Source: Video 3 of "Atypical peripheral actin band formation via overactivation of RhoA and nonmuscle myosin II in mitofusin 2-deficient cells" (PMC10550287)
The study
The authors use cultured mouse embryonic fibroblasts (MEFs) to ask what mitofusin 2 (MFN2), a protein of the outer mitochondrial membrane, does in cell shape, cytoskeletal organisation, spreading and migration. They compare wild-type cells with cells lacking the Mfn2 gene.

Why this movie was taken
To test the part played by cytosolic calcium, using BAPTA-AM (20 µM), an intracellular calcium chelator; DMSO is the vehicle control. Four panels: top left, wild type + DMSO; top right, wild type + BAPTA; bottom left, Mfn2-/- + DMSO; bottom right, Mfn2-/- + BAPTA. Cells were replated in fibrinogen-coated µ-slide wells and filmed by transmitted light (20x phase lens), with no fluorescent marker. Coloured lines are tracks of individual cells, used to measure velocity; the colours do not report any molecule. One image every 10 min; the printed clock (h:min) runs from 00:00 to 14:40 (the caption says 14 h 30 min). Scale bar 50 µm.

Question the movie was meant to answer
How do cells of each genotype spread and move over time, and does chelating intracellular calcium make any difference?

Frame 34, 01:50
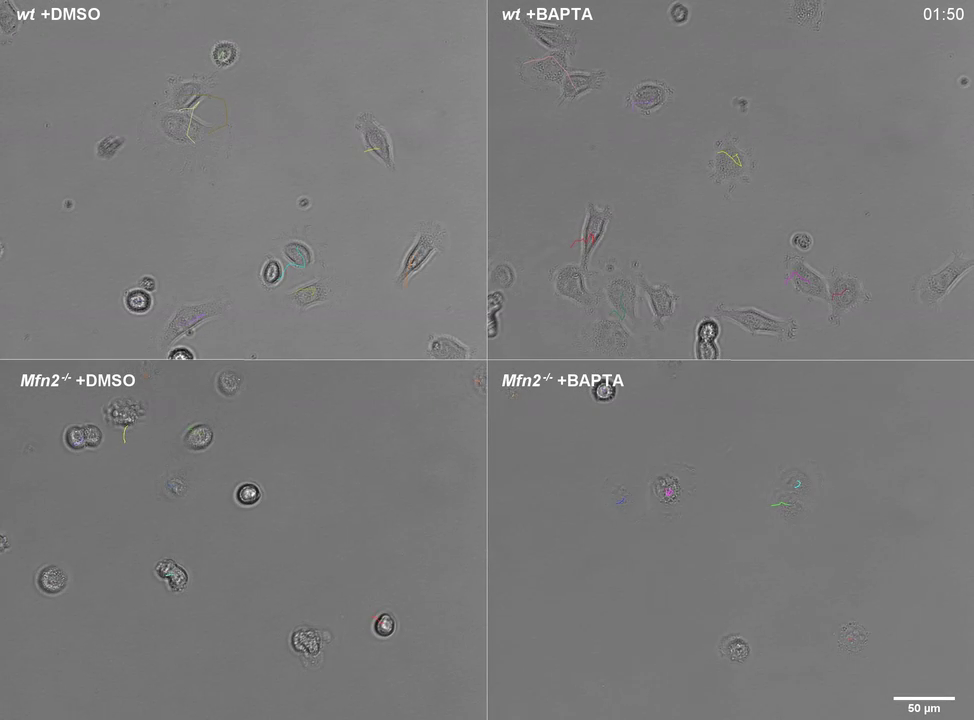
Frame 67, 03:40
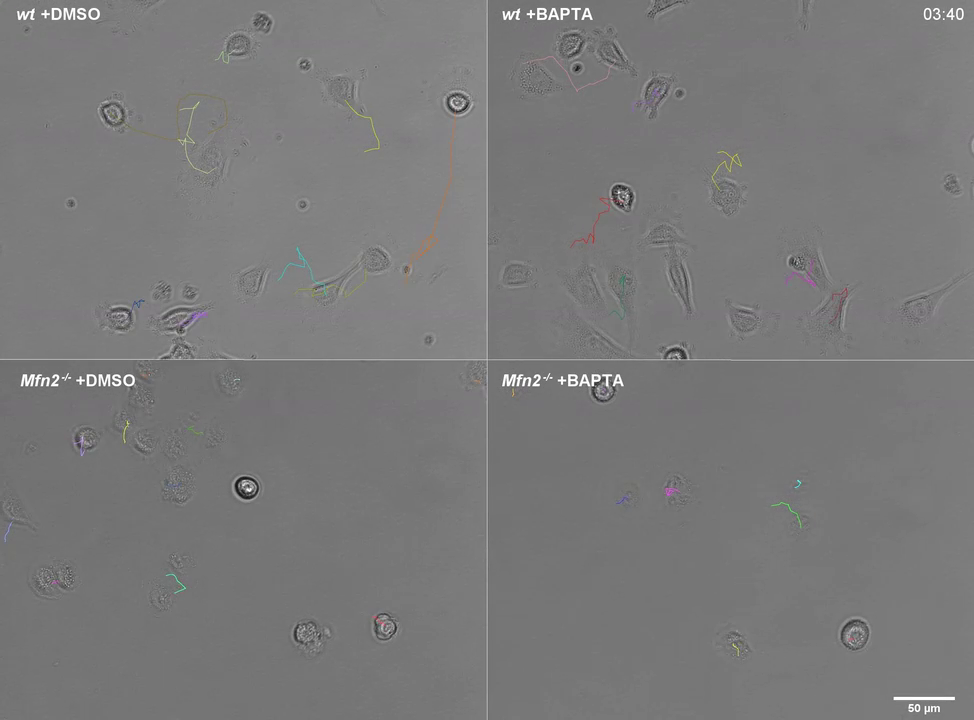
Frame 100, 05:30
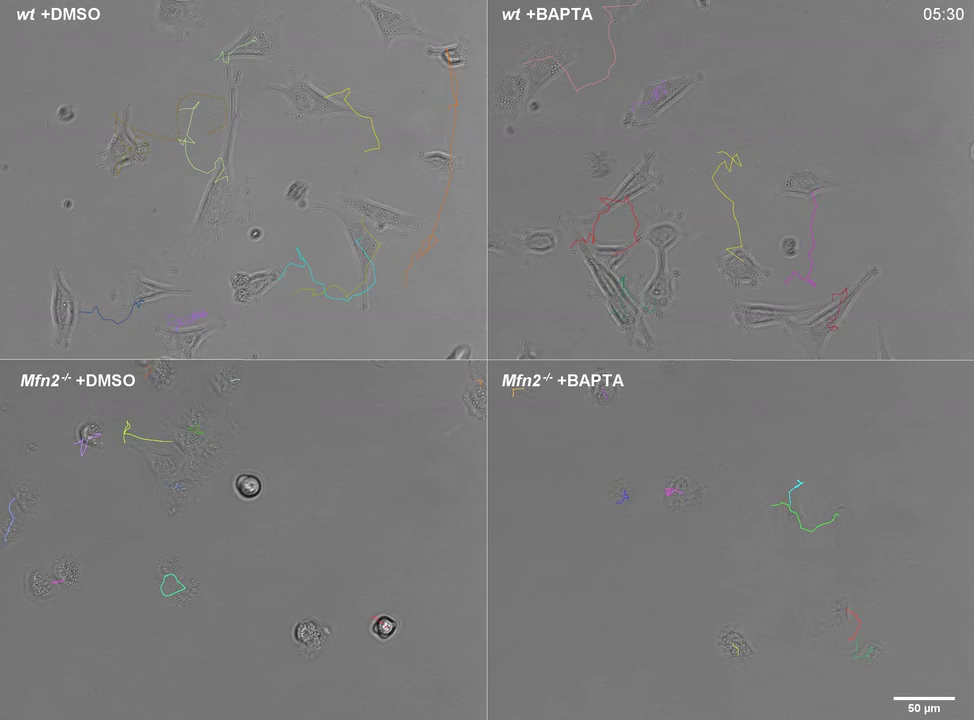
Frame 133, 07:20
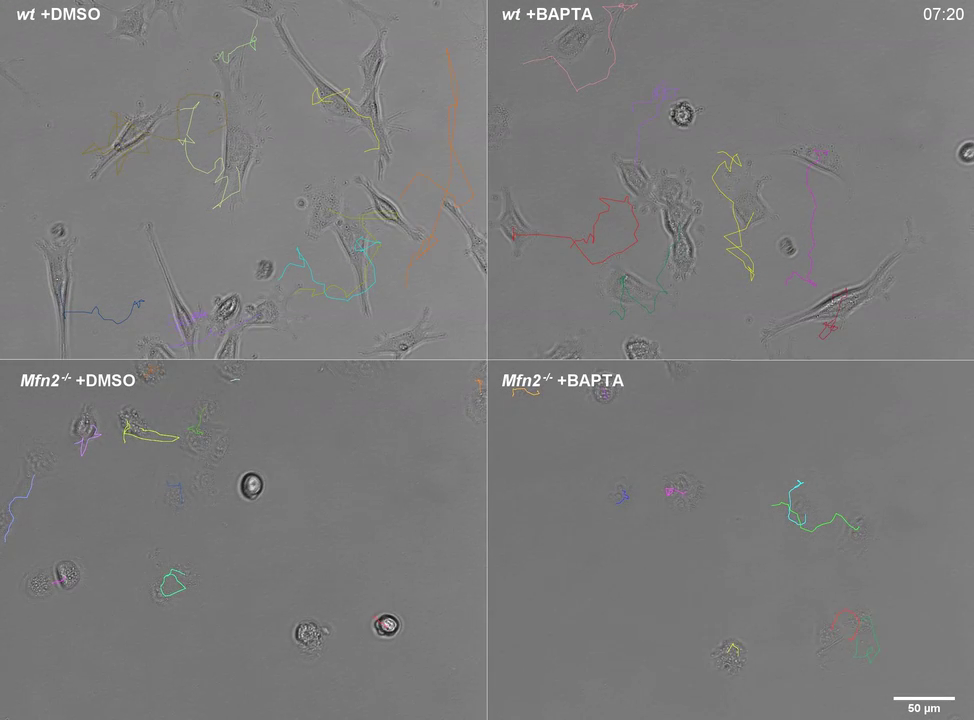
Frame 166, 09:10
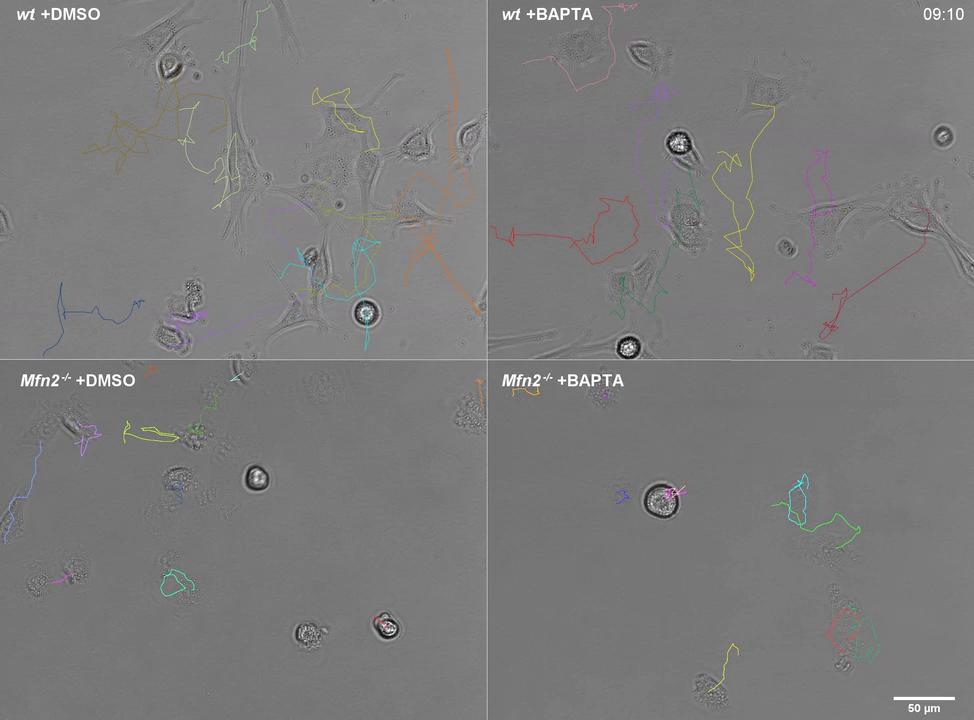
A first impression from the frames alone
Knockouts appear to stay round for much less time before cytokinesis than wild-type cells. Seen: several Mfn2-/- cells go from flat to sphere to two bodies within 10-20 min. Examples are 02:00 to 02:10, flat at 09:00 then sphere at 09:10 and lobed at 09:30 (BAPTA), 12:00 to 12:20, and 12:40 to 12:50. One DMSO knockout is flat at 09:10, a sphere at 09:30 and flat again by 10:00. Wild-type DMSO spheres last longer: about 03:40 to 05:00, 09:10 to 10:00 and 11:00 to 12:00. Known: adherent cells usually round in early mitosis and stay round through metaphase. Inference: knockouts may stay flat through early mitosis and round only near anaphase, or mitosis itself may be shorter. Weak cortical tension or altered adhesion release could cause late rounding. The notes treat division as normal in both genotypes and do not compare its timing. Numbers are small, sampling is every 10 min, and the last long-lived knockout sphere is an exception whose mitotic entry is uncertain.

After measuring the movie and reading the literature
Shorter rounding in knockouts does not clearly repeat
In this one movie six dividing cells without mitofusin 2 stayed round for about half as long as four normal cells before splitting, but 18 such cells and 35 normal cells in the paper's other movies stayed round for nearly the same time, so the gap here comes mostly from the four slow normal cells.

When an attached fibroblast divides it pulls in its edges, becomes a sphere, splits and spreads again. The first reader saw knockout cells pass quickly through the sphere stage and wild-type cells linger, and proposed late rounding or short mitosis.

The deciding test, a nuclear marker at 1-2 min intervals, cannot be run on these unlabelled movies. The test that can be run, repetition in other movies, came out against a large effect.

In this movie the description is broadly right. There are 89 images at 10-min steps. From closed sphere to first two-lobed shape, four wild-type divisions in DMSO took 30-50 min (mean 40) and six knockout divisions 10-30 min (mean 18; p=0.021). Two hand-timed knockout divisions raise that mean to 21 min (p=0.016). The ranges touch, and a looser definition weakens the contrast (p=0.13).

I detected spheres in the other movies and scored shuffled strips before revealing genotype; blinding was imperfect. There, 35 wild-type divisions averaged 18.9 min and 18 knockout divisions 17.2 min (p=0.61; 95% interval -2.3 to +5.8 min). MFN2 re-expression (17 min, n=7) and the ER-mitochondria tether (17 min, n=7) do not lengthen the stage. A 10-min shift would have been detected (p about 1e-5).

So the six knockout cells match the 18 elsewhere (18 v 17 min), and the four wild-type cells are unusual (40 v 19 min, p=0.002). Why is untested. Two of the four are large or blebbing and form several bodies, which might mean abnormal mitosis.

Results on the other side: the stratified test including this movie gives p=0.007. Without it the gap is 3.8 min in the reader's direction (p=0.21). In the 'video5' file 3 of 3 knockout+vector cells take 10 min, and the two CaMKII-expressing knockouts average 12 (n=5) and 14 min (n=8), against 17 min in its 19 wild-type cells. I also omitted crowded, detached or cut-off spheres, some long ones in wild type, and the detector missed at least three knockout divisions here. A shortening of a few minutes therefore remains possible.

The paper does not time division in the parts I read; searches for mitosis, mitotic and division find nothing, and Fig 3 plots tracks and velocity. Fig 3 supplement 1 was not viewed, only its legend. The nearest paper opened, PMC4521854, reports serum-dependent growth of the same lines, a different quantity. PMC3763371 gives normal rounding in HeLa.

The file opened as Video 5 carries the printed labels of Video 6.

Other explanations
1. Loss of Mfn2 causes late rounding or a shorter mitosis by a large amount (reader's view). For: p=0.02 in this movie. Against: absent across 18 knockout v 35 wild-type divisions elsewhere; re-expressing cells are no longer (knockout+MFN2 17 min n=7; +MFN1 22 n=5; +tether 17 n=7). About 5%.

2. A small general shortening of a few minutes. For: same direction in Video 4 and 'video5', stratified gap 3.8 min. Against: p=0.21, no rescue by MFN2, none in Video 7. Not excluded; about 10%, and compatible with the main explanation of the large gap.

3. An effect seen only in this experiment, with wild type slowed and knockout resistant. For: the two DMSO panels here. Against: the DMSO groups of Video 7 are equal, but only 2 knockout divisions could be scored. About 5%.

4. 10-min sampling produces the difference. Unlikely for a 20-min mean gap; but gaps of a few minutes cannot be resolved.

5. Misread detachment or loosely attached interphase rounding. True for the t6-t77 knockout sphere and possible for the 90-min wild-type sphere, both excluded; the scored cells become two or more bodies.

The test that would separate late rounding from short mitosis, a nuclear marker at 1-2 min, cannot be run on these unlabelled movies.

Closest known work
PMC4521854 (opened, passages read): same two ATCC lines; Mfn2-null cells proliferate faster in FBS and slower in BCS. Same cells; population growth, not time spent round. PMC3763371 (opened, passages read): HeLa rounding begins in early prophase, about 6 min before nuclear envelope breakdown, lasts 13.6 min and needs Ect2/RhoA; no mitofusin. PMC4965743 and PMC10378656 (not opened, abstract openings only): Mfn2 siRNA in oocyte meiosis; review of DRP1/MFN2 and the cell cycle. My four searches found no rounding time for Mfn2-null fibroblasts. What is left as new is only a null count: no large difference in 53 divisions outside this movie.

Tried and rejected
A first template detector timed out, replaced in a check. An absolute dark-ring detector fragmented tracks and was not used. Secondary measures: detector track length, wild type 80 v knockout 55 min (p=0.05) in this movie and 49 v 38 min (p=0.60) elsewhere; furrow to last sphere, 37.5 v 27 min (p=0.32) and 22 v 17 min (p=0.37). All lean toward longer rounding in wild type, none significantly outside this movie. Fraction of one-image spheres elsewhere: wild type 12/35, knockout 7/18. Timing within the movie: other wild type early 19 v late 18.5 min. Wild type+BAPTA holds long-lived clumps of spheres (t54-t86) that could not be scored; two divisions timed, 10 and 30 min. Not done: second scorer, detector recall in the other movies, survival analysis with cut-off cells, drug panels of Video 7.

